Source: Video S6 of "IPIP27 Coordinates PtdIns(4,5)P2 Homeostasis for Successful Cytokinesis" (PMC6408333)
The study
The authors use RNAi in cultured Drosophila S2 cells and human HeLa cells to study IPIP27 (dIPIP in flies), a binding partner of the inositol phosphatase OCRL, and related proteins, asking what they do in phosphoinositide regulation and cytokinesis.

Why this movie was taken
SH3PX1, the fly ortholog of SNX9, has SH3, PX and BAR domains and was examined as a candidate partner of dIPIP. Live S2 cells were filmed after 6 days of dsRNA treatment. Left panel: Control. Right panel: SH3PX1 RNAi. The images are greyscale transmitted light with no visible fluorescent marker; the video caption says fluorescence microscopy, but the matching figure legend says phase contrast and the methods mention brightfield. One frame every 6 min; the printed clock runs from 0 to 114 min (the caption gives 13 h for the whole recording). It is not stated which event, if any, 0 min marks. No scale bar is visible in the frames shown.

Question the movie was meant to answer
Do S2 cells treated with SH3PX1 dsRNA differ from control cells in how they divide, including cell shape, cell surface and outcome of division?

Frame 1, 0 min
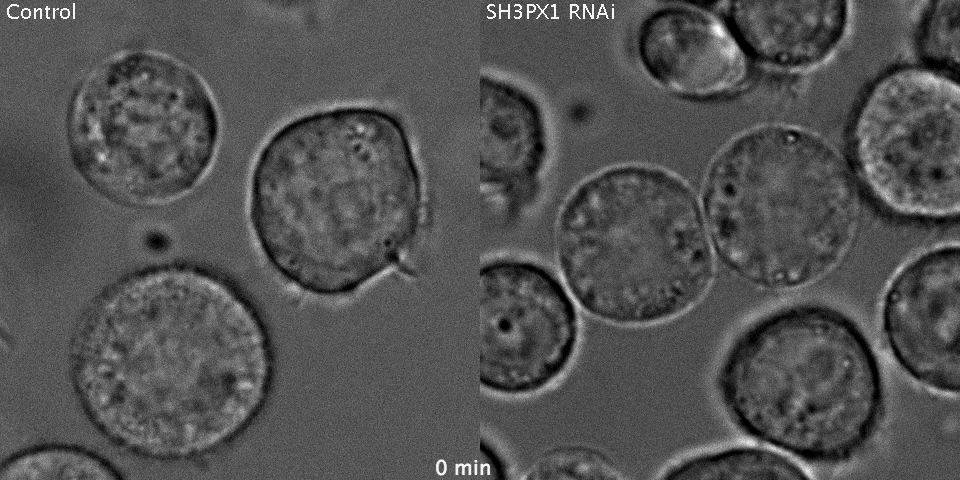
These are Drosophila S2 cells, loosely attached and fairly round even in interphase. To divide, such a cell stiffens its actin cortex into a sphere and builds a spindle. At anaphase, spindle signals activate Rho at the equator, and an actomyosin ring pinches the cell in two while the polar cortex must stay attached to the membrane. That attachment and the furrow depend on PI(4,5)P2, whose distribution is controlled by phosphatases such as OCRL, partnered by dIPIP. SH3PX1 can bind phosphoinositides, curve membrane and recruit endocytic and actin regulators, so its loss could plausibly disturb this lipid control, giving blebs, unstable furrows or failed abscission. Six days of dsRNA should have depleted it, though the frame cannot show how fully.

Nothing is cleaving yet. In the RNAi panel, two touching cells are smooth spheres whose granules and vesicles lie near the periphery around a fairly uniform centre, as when a spindle excludes organelles; they are probably in mitosis before anaphase, but no chromosomes are resolved. The large round control cell has a similar, less distinct centre and may also be mitotic. A control neighbour, more angular with short spikes, looks like an attached interphase cell. Neither candidate RNAi cell shows blebs, so there is no evident surface defect at this stage.

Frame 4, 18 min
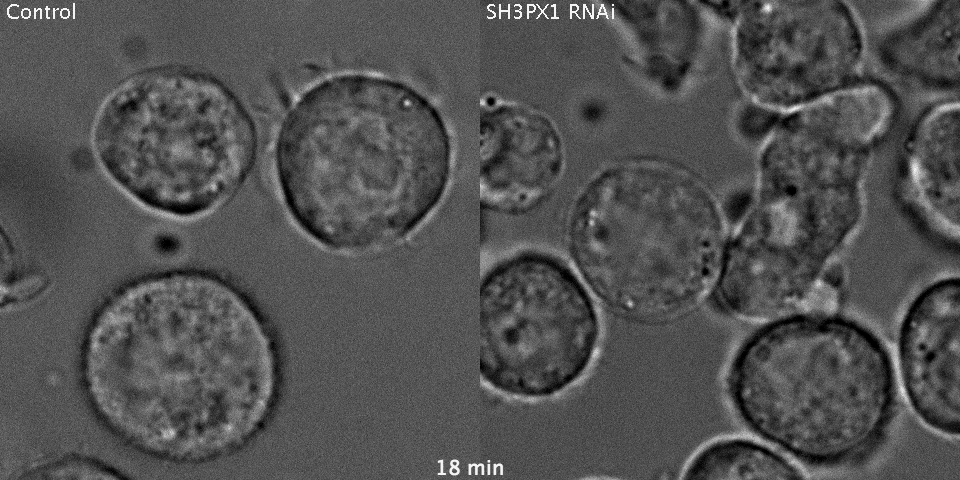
The right-hand of the two candidate RNAi cells has probably entered anaphase, and its cortex has become unstable. It was still a smooth sphere at 12 min; by 18 min it is elongated, with a large, clear, granule-poor lobe at one pole, a smaller protrusion near the other, and darker, out-of-focus bulges along its side. Such lobes look like blebs: cortical contraction raises pressure, and membrane balloons where the cortex tears or detaches, filling with cytosol before organelles follow. The flanks undulate, but no deep furrow is visible.

Its partner stays round and bleb-free, so the change probably follows mitotic exit rather than SH3PX1 loss alone. Weak membrane–cortex attachment from disturbed PI(4,5)P2 could explain the blebs, but dividing cells can bleb briefly at their poles normally, and no control cell has yet divided for comparison. The large control cell remains round, while its spiky neighbour has rounded somewhat.

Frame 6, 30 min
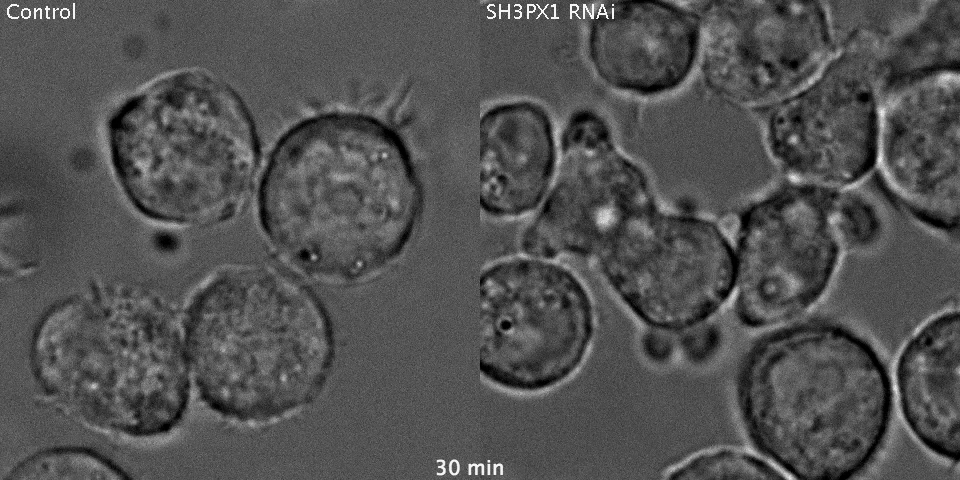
Control and RNAi cells have now both begun or finished cleaving, so the comparison missing earlier is available: furrowing works in both, but the cortex behaves differently. The large control cell, confirmed as mitotic, was round at 18 min, had a waist about two thirds of its daughters' width at 24 min and was two rounded daughters by 30 min. Its surface is rough, with a ragged edge and short spikes on one daughter, but carries no large rounded lobe, so its cortex apparently held the membrane as the ring contracted.

The first RNAi cell also split into two bodies by 24 min, at a similar pace, but its daughters were distorted, and a round bleb beside the division site at 24 min is still on the lower daughter at 30 min. Its partner, round until 24 min, has since elongated and furrowed to a similar degree as the control did at 24 min, with a knob at one pole and paired blebs at the other. Blebs therefore form both at the poles, where normal dividing cells may bleb, and near the equator, where the membrane should be held by the furrow cortex. This repeat suggests weak membrane–cortex attachment or excess contraction on mitotic exit, while the contractile ring still works. PI(4,5)P2 is not measured here, and abscission is not resolved in either panel.

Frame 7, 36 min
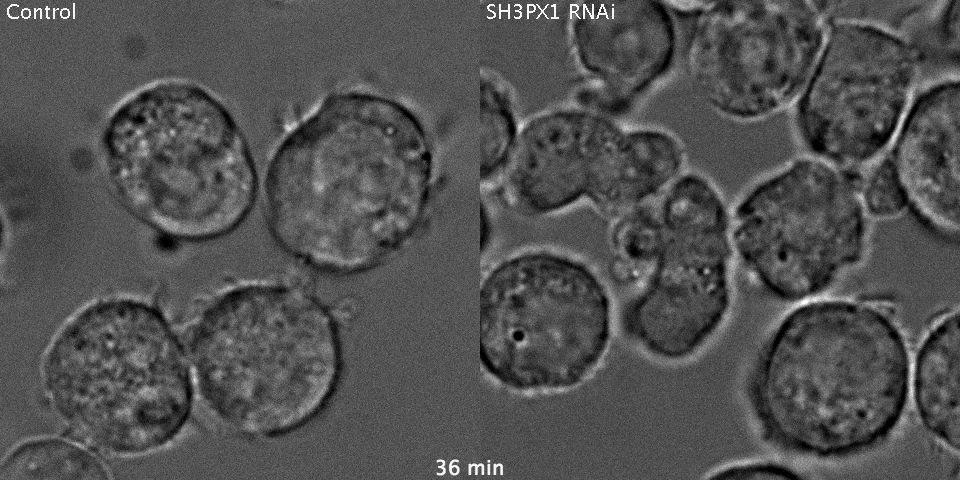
The second RNAi cell has now cleaved, but its daughters cannot hold a simple shape. Its half-formed furrow at 30 min has become a near-complete separation, so ring constriction still works. Each daughter, however, is itself bilobed: one has a large lobe beyond a constricted waist, the other is elongated and indented, and small rounded, vesicle-like protrusions cluster beside the division site. The paired polar blebs are gone, while the new bulges lie elsewhere. In this cell, instability has therefore spread from the poles to the division site and daughter bodies, probably because contractile cortex squeezes cytoplasm through wherever the cortex is weak or detached.

In the first RNAi pair, the lower daughter is now angular and ruffled, and the rounded bleb beside its division site has become a wedge-shaped lobe against a neighbour, so its surface remains unsettled at least 12 min after cleavage. The control daughters, of similar age, stay round and in contact, with only fine projections. Duration alone does not prove a defect: in a companion recording of this study, one control daughter with labelled F-actin blebbed about 20 min after its furrow closed. The size of these lobes and their place beside the division site are the stronger contrast; weak attachment and excess contractility both remain possible. Abscission is still unresolved.

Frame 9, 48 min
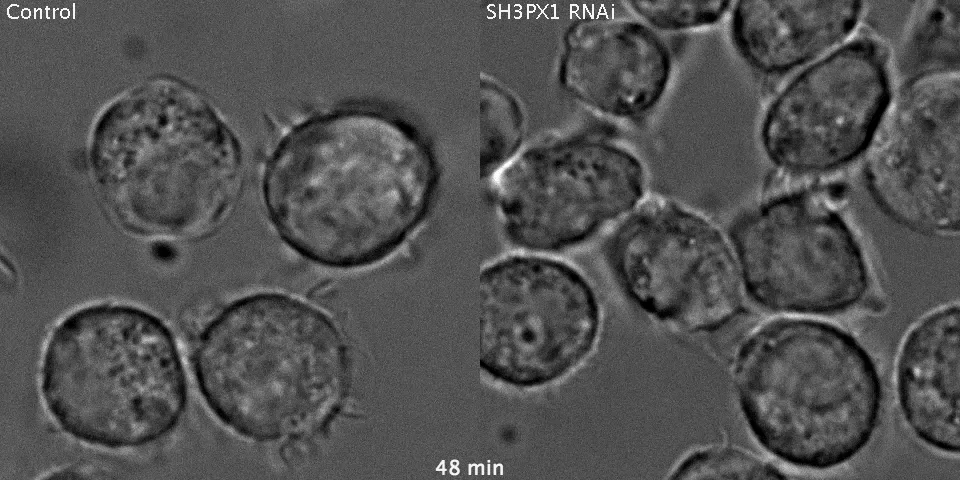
The RNAi daughters have become more compact, so their cortex can pull bulges back in the minutes after cleavage. In the second pair, one bilobed daughter had already drawn into a broad oval with one remaining notch by 42 min; the other was still notched and ragged then, but is compact by 48 min, and the vesicle-like protrusions beside the division site have mostly gone. Actin and myosin probably reassembled beneath the bulging membrane and pulled it back, as in bleb retraction elsewhere. Permanent loss of membrane–cortex attachment is therefore unlikely; a delayed repair or a transient excess of contractility fits better, though one compact frame does not show that the instability is over.

The lower daughter of the first pair rounded smoothly by 42 min, then became angular with pointed corners, probably re-attaching and spreading. Fine strands and a small dark body lie between it and its sister, but a midbody cannot be told from cell projections. Neither RNAi pair has re-fused. Control daughters stay round, with fine projections, and show no comparable bulging to recover from.

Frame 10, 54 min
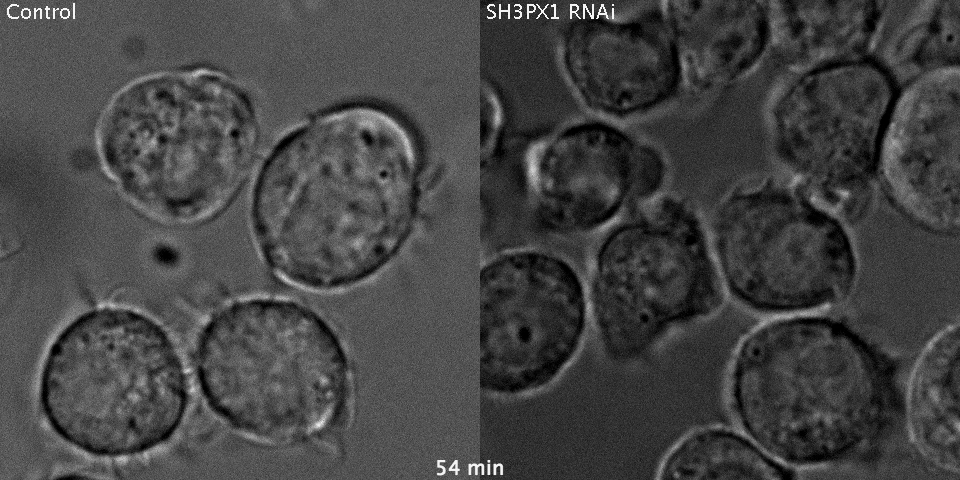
The RNAi daughters' surfaces are still unstable: the second pair's left-hand daughter, a compact oval at 48 min, has contracted into a rounder body with a broad, smooth, granule-poor lobe on one side. This looks like a fresh bleb, with cytosol pushed through a weak patch of cortex while organelles stay behind. The RNAi image is dimmer at this time point and the lobe partly out of focus, which may exaggerate its emptiness, but its outline is clear. Repair and renewed detachment probably alternate, about 18 min after this pair cleaved.

Its sister takes another course, becoming angular with a pointed lower edge and a ragged, granular protrusion near the division site, probably re-attaching and spreading. In the first pair, the lower daughter has lost most of its sharp corners while the upper one has become more angular, and small vesicle-like protrusions remain between them.

Control daughters stay round, with only fine projections. No pair in either panel has re-fused, but abscission remains unresolved.

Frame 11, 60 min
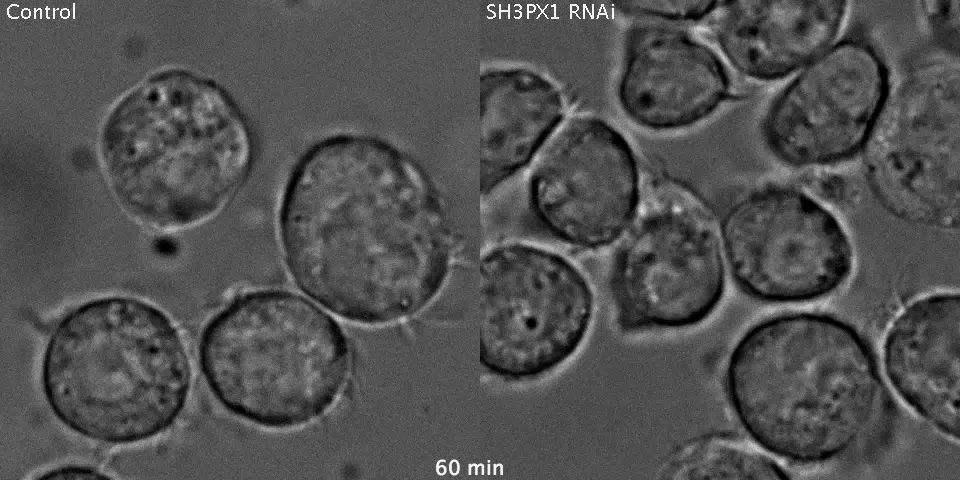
The RNAi daughters have settled again and are probably entering interphase. In the second pair, the left-hand daughter has lost the broad lobe seen at 54 min and is now a smooth oval pressed against a neighbour. Bleb retraction in other cells takes about 1–2 min (PMC4632591), so cortex rebuilt under the bulge could easily have pulled it in within this interval. Its sister has a compact body with a thin, granular sheet near the division site and a flat wedge at its base, more like spreading, actin-supported edges than round blebs.

In the first pair, both daughters are compact, and each now shows a round or oval, nucleus-like outline, the lower with a central spot that could be a nucleolus. This suggests nuclei have re-formed despite the disturbed cortex. Small debris-like bodies remain between them.

Control daughters are still round with fine projections. Neither panel shows re-fusion, so the visible defect remains one of surface stability; abscission is unresolved.

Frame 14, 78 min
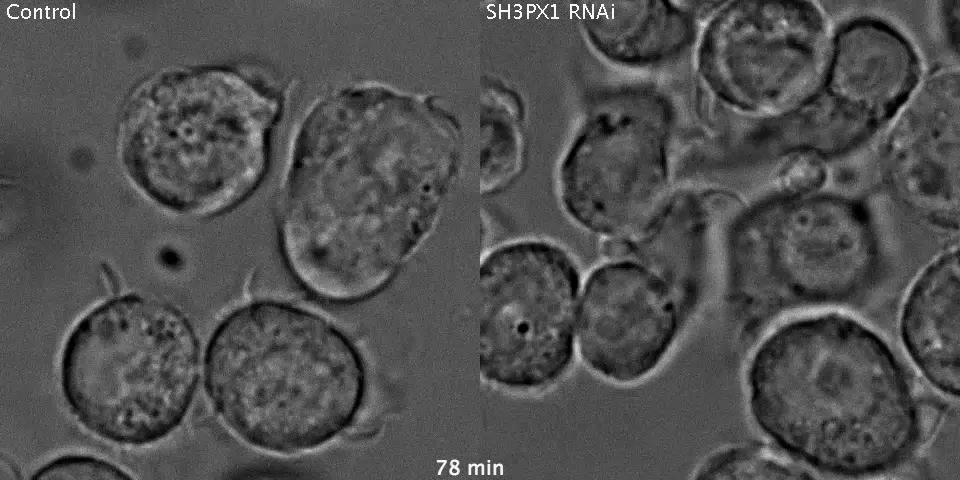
The RNAi daughters now mostly spread and protrude, which fits interphase entry, although blebbing has not wholly stopped: the upper daughter of the second pair pushed out a rounded knob beside a neighbour at 66 min and lost it by 72 min. In the first pair, the upper daughter had put out a broad, low-contrast extension by 66 min and has kept it, while the lower daughter extended one flank, rounded by 72 min, then spread a wide skirt around a body with a nucleus-like outline. In the second pair, the lower daughter has gone from triangular to elongated to a compact body with a flat lobe, and its sister sent out fine strands, then a wedge. Flat sheets suggest branched actin pushing membrane outward. Yet SH3PX1 loss impaired spreading and lamellipodia in S2 cells on concanavalin A (PMC4728355), so either this defect is partial here, the substrate differs, or some lobes are pressure-driven.

A small round body persists between the first pair, perhaps a shed bleb or division remnant. Neither pair has re-fused.

Control daughters stay round, with longer, curled projections. However, the large undivided control cell, the spiky neighbour of the first frame, has ruffled and elongated with a smooth, granule-poor end, so lobes alone are not specific to SH3PX1 loss; their link to division is the stronger evidence.

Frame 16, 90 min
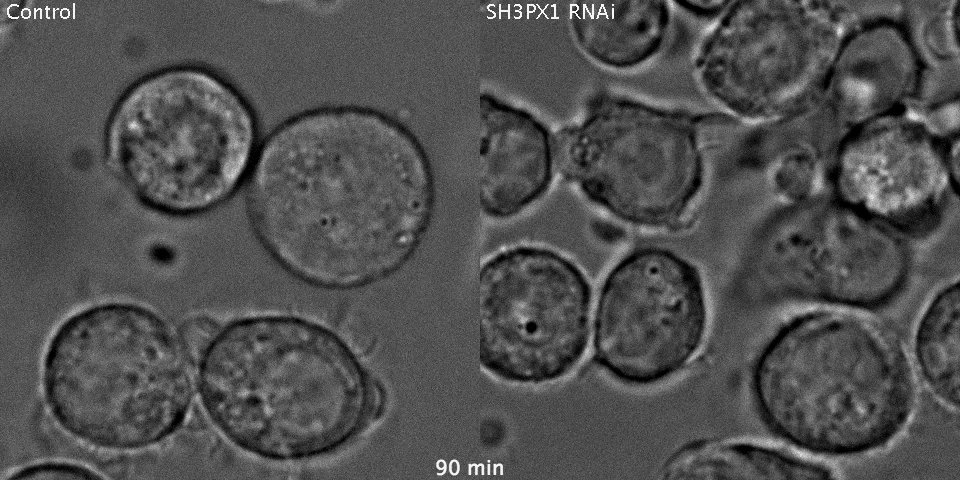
The RNAi daughters are behaving as actively protruding interphase cells, extending and withdrawing protrusions within single 6 min intervals. In the second pair, the lower daughter's flat lobe became a vesicle-filled protrusion by 84 min, then was withdrawn, leaving a compact oval; its sister rounded, then turned angular with pointed corners around a nucleus-like outline, probably pulling on new adhesions. In the first pair, the lower daughter lost most of its skirt by 84 min, with vesicles gathered beside its probable nucleus, and its edge has since become broad and indistinct. Neither pair has re-fused. The large pale neighbour that flanked the first pair until 84 min is no longer recognisable; a smaller, bright, granular cell now sits partly in its place. It may be the same cell contracted and raised off the focal plane, or another that moved in, but it is not a division product of the pair.

Control daughters also show a nucleus-like outline, and one carries small rounded lobes, so late lobes are weak evidence of a defect. The large control cell has rounded smoothly since 84 min, with dispersed granules, possibly pre-mitotic rounding, though chromosomes are unresolved.

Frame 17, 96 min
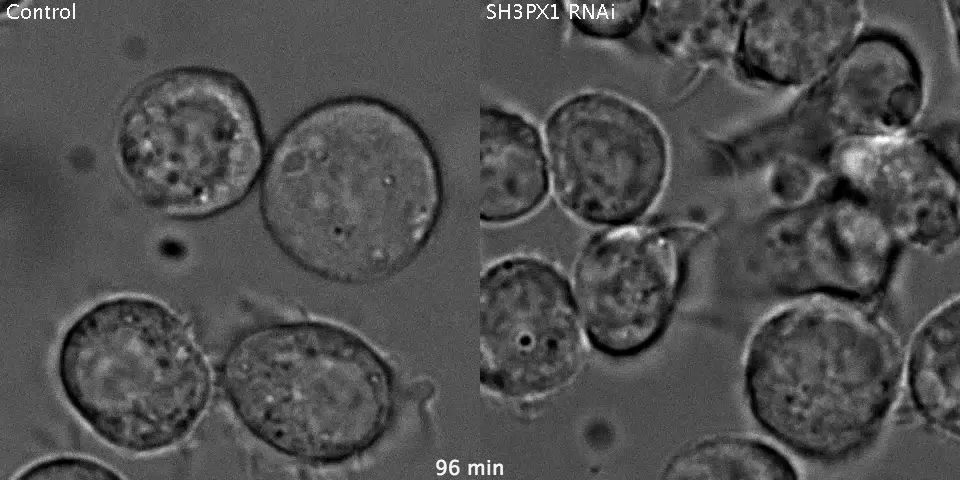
The RNAi daughters keep remodelling as individual interphase-like cells, and the two pairs now diverge. In the second pair, the upper daughter has withdrawn its pointed corners and vesicle-filled side protrusion and become a smooth, round cell, so its cortex can still pull the surface in evenly within 6 min. Its sister stays compact and now presses against it, with thin curved strands beside the contact. These look more like fine projections or retraction fibres than a division bridge.

In the first pair, the upper daughter's extension has become a longer, better-defined arm, probably actin-driven spreading. The lower daughter keeps a broad, flat sheet, while its body has turned angular and folded against the bright granular cell. That neighbour has itself lost its round outline and bulges irregularly, so crowding or contact may contribute to the distortion.

Control daughters remain separate, and the small lobes on one have given way to a thin, curled projection. The large control cell stays round, with no sign of anaphase. Neither RNAi pair has re-fused.

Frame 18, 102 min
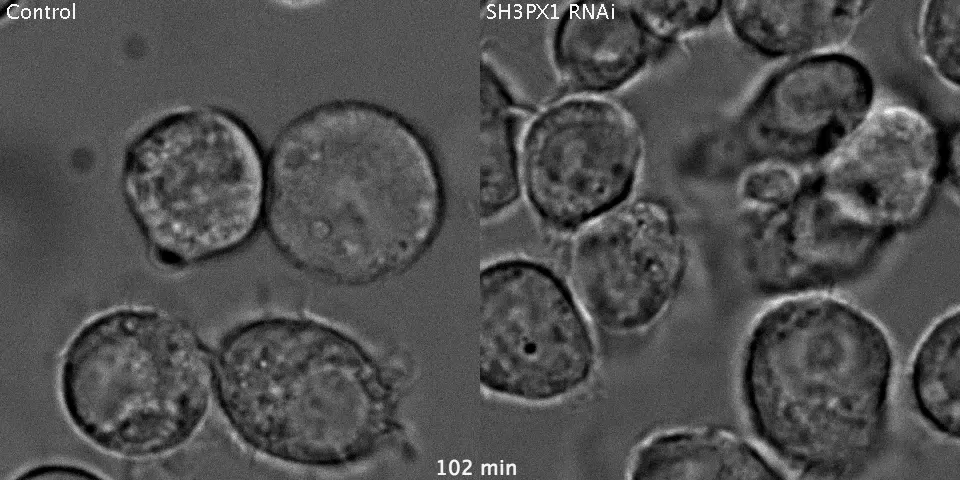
The RNAi daughters are mostly drawing their surfaces in, consistent with interphase remodelling rather than another failure of division. In the second pair, the lower daughter has changed from a narrow, compressed oval to a rounder cell and lost the curved strands at its contact. That fits retraction fibres or fine projections better than a division bridge. Its sister has regained a slight angle.

In the first pair, the upper daughter is now a smoother oval around a clear nucleus-like outline, with a shorter, fainter arm. The lower daughter's sheet has shrunk, and its body is indented where the bright granular neighbour, now compact and rounded, overlaps it, so contact probably explains much of its distortion. The small body between them shows a sharp edge and granular contents, suggesting a membrane-bounded fragment, though its origin is unknown.

One control daughter now carries a cluster of small projections along its free edge, so late surface activity is not specific to SH3PX1 loss. The large control cell remains round, without anaphase. Neither RNAi pair has re-fused.

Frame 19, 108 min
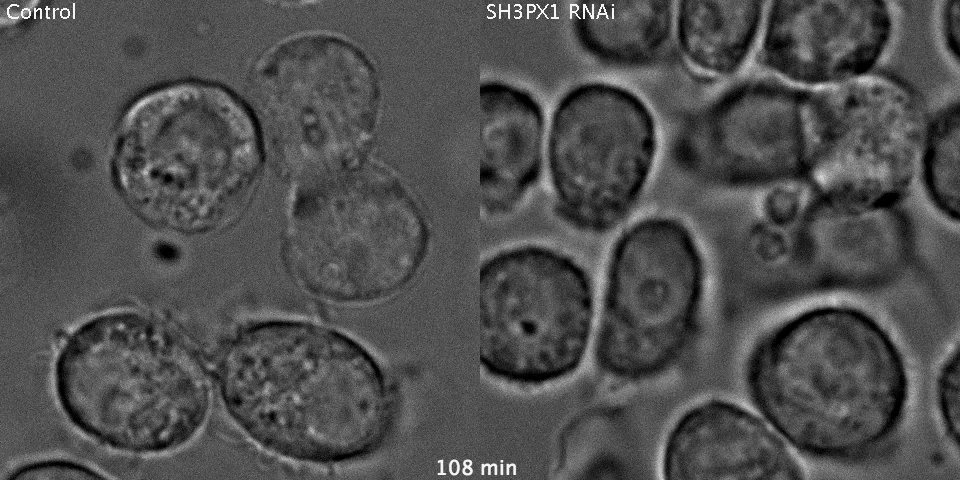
The large control cell is dividing, which settles the earlier suspicion that its rounding was pre-mitotic; it rounded about 24 min before this furrow appeared. It was a sphere at 102 min and is now two rounded lobes joined at a waist about three fifths of their width, so anaphase onset and a large part of furrow ingression probably fit within 6 min, as in the first control division. Its daughters have smooth outlines and no large polar or lateral blebs, so the cortex is apparently holding the membrane while the ring contracts. This second control division strengthens the contrast with the two RNAi divisions, although the numbers are small and a brief bleb between frames would be missed.

In the RNAi panel, the second pair's daughters have become smooth ovals, one with a clear nucleus and probable nucleolus, and stand less closely pressed together. Their facing ends remain close at one side, and the blurred focus broadens the bright border between them, so this does not show abscission. In a companion recording, control daughters kept a tubulin-labelled bridge for well over an hour after their furrow closed, a bridge that would be hard to see here. The first pair also looks smoother, partly because of the focus change. Two small bodies now lie beside it, either fragments of the earlier one or one newly in focus.

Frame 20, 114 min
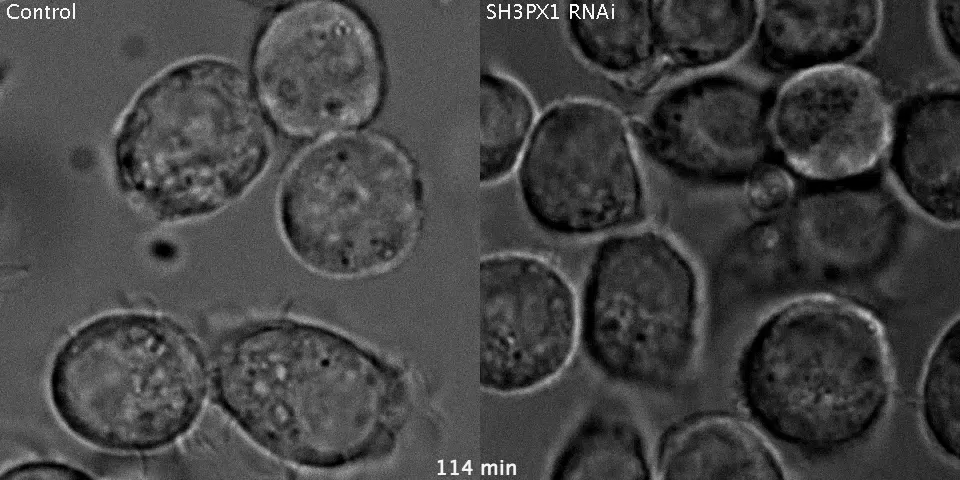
The second control division has finished cleaving cleanly. The waist of 108 min has closed, leaving two smooth, round daughters that touch at one narrow point. Neither shows a large bleb, so the cortex probably stayed attached to the membrane throughout ring closure, although abscission itself is not resolved. Among the older control daughters, one has extended a ruffled, granule-poor edge with fine projections, probably actin-driven spreading.

In the RNAi panel, the second pair's daughters have turned angular, like re-attaching interphase cells, with their facing corners close together; no bridge can be seen or excluded. The first pair stays separate beside a granular neighbour that is now spherical, and at least one small vesicle-filled body persists between them.

Across this clip, both RNAi cells cleave and neither pair re-fuses in the 78 min or more that follow, but large blebs form during and after furrowing, at the poles and beside the division site, unlike in the two control divisions. SH3PX1 therefore probably supports cortical stability more than furrowing; four divisions, without rescue, cannot establish the mechanism or exclude later failure.

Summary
A dividing S2 cell must contract its equator while the rest of its cortex holds the membrane against cytoplasmic pressure, a balance known to depend on PI(4,5)P2 and actin regulators. At 0 min two touching SH3PX1 RNAi cells were smooth, probably mitotic spheres. The first became lobed by 18 min and was two bodies by 24 min, with a round bleb beside its division site; the second was partly furrowed with polar blebs at 30 min and nearly separated by 36 min, its daughters bilobed. A control cell was partly furrowed at 24 min and gave two rounded daughters by 30 min. A second control cell, rounded from 84 min, was partly furrowed at 108 min and separated by 114 min, without large blebs.

RNAi daughters became more compact by 48 min; one bulged again at 54 min, and they settled at 60 min with nucleus-like outlines in the first pair. They then extended and withdrew protrusions, probably as interphase cells. No pair re-fused, but abscission was never resolved.

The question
Partly. Both visible RNAi divisions differed from both control divisions in shape and surface: large lobes and blebs, at the poles and beside the division site, accompanied furrowing and outlasted it (18, 24, 30, 36 and 54 min), whereas control cells stayed smooth or finely spiky (24, 30, 108 and 114 min). Outcome did not visibly differ: all four cells cleaved within about 6–12 min of first changing shape, and the RNAi pairs stayed as two bodies for about 90 and 78 min. In a companion recording, a dIPIP-depleted cell also blebbed around its division site but re-fused into one binucleate cell within about 45 min of furrowing, which neither pair here did. SH3PX1 therefore probably supports cortical stability during mitotic exit more than ring constriction. Some blebbing is normal, since a control daughter in the same companion recording blebbed about 20 min after its furrow closed. Four divisions, crowding in the RNAi panel, no rescue and no lipid, actin or midbody marker leave frequency, mechanism and late failure open. Late lobes are weak evidence, because control cells also ruffled and formed small lobes.

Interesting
1. The RNAi cells bleb only once they elongate; the second stayed smooth while its neighbour already blebbed. SH3PX1 may matter specifically when contractility changes at anaphase, through lipid control or through the actin nucleators it works with; its loss impairs S2 lamellipodia (PMC4728355). Moderately sure of the timing, from two cells; unsure of the route. Test: film tagged myosin, a PI(4,5)P2 sensor and chromosomes, with reduced Rho kinase activity, Scar or Wasp depletion and RNAi-resistant SH3PX1.

2. Small, vesicle-containing bodies lie beside the division products (36 min) and near the first pair to the end (96 and 114 min). They could be blebs pinched off during division, costing the daughters cytoplasm, or unrelated debris. Low confidence. Test: label membrane and cytosol, follow the bodies in three dimensions, and bleach one to see whether its signal recovers from a daughter.

3. The two touching RNAi cells divided within about 12 min of each other, perhaps because they were sisters from an earlier division with matched cell cycles. Low confidence; chance or mitotic delay could also explain it. Test: trace lineages backward in longer recordings and compare sister synchrony with that of unrelated neighbours, in control and RNAi cells.

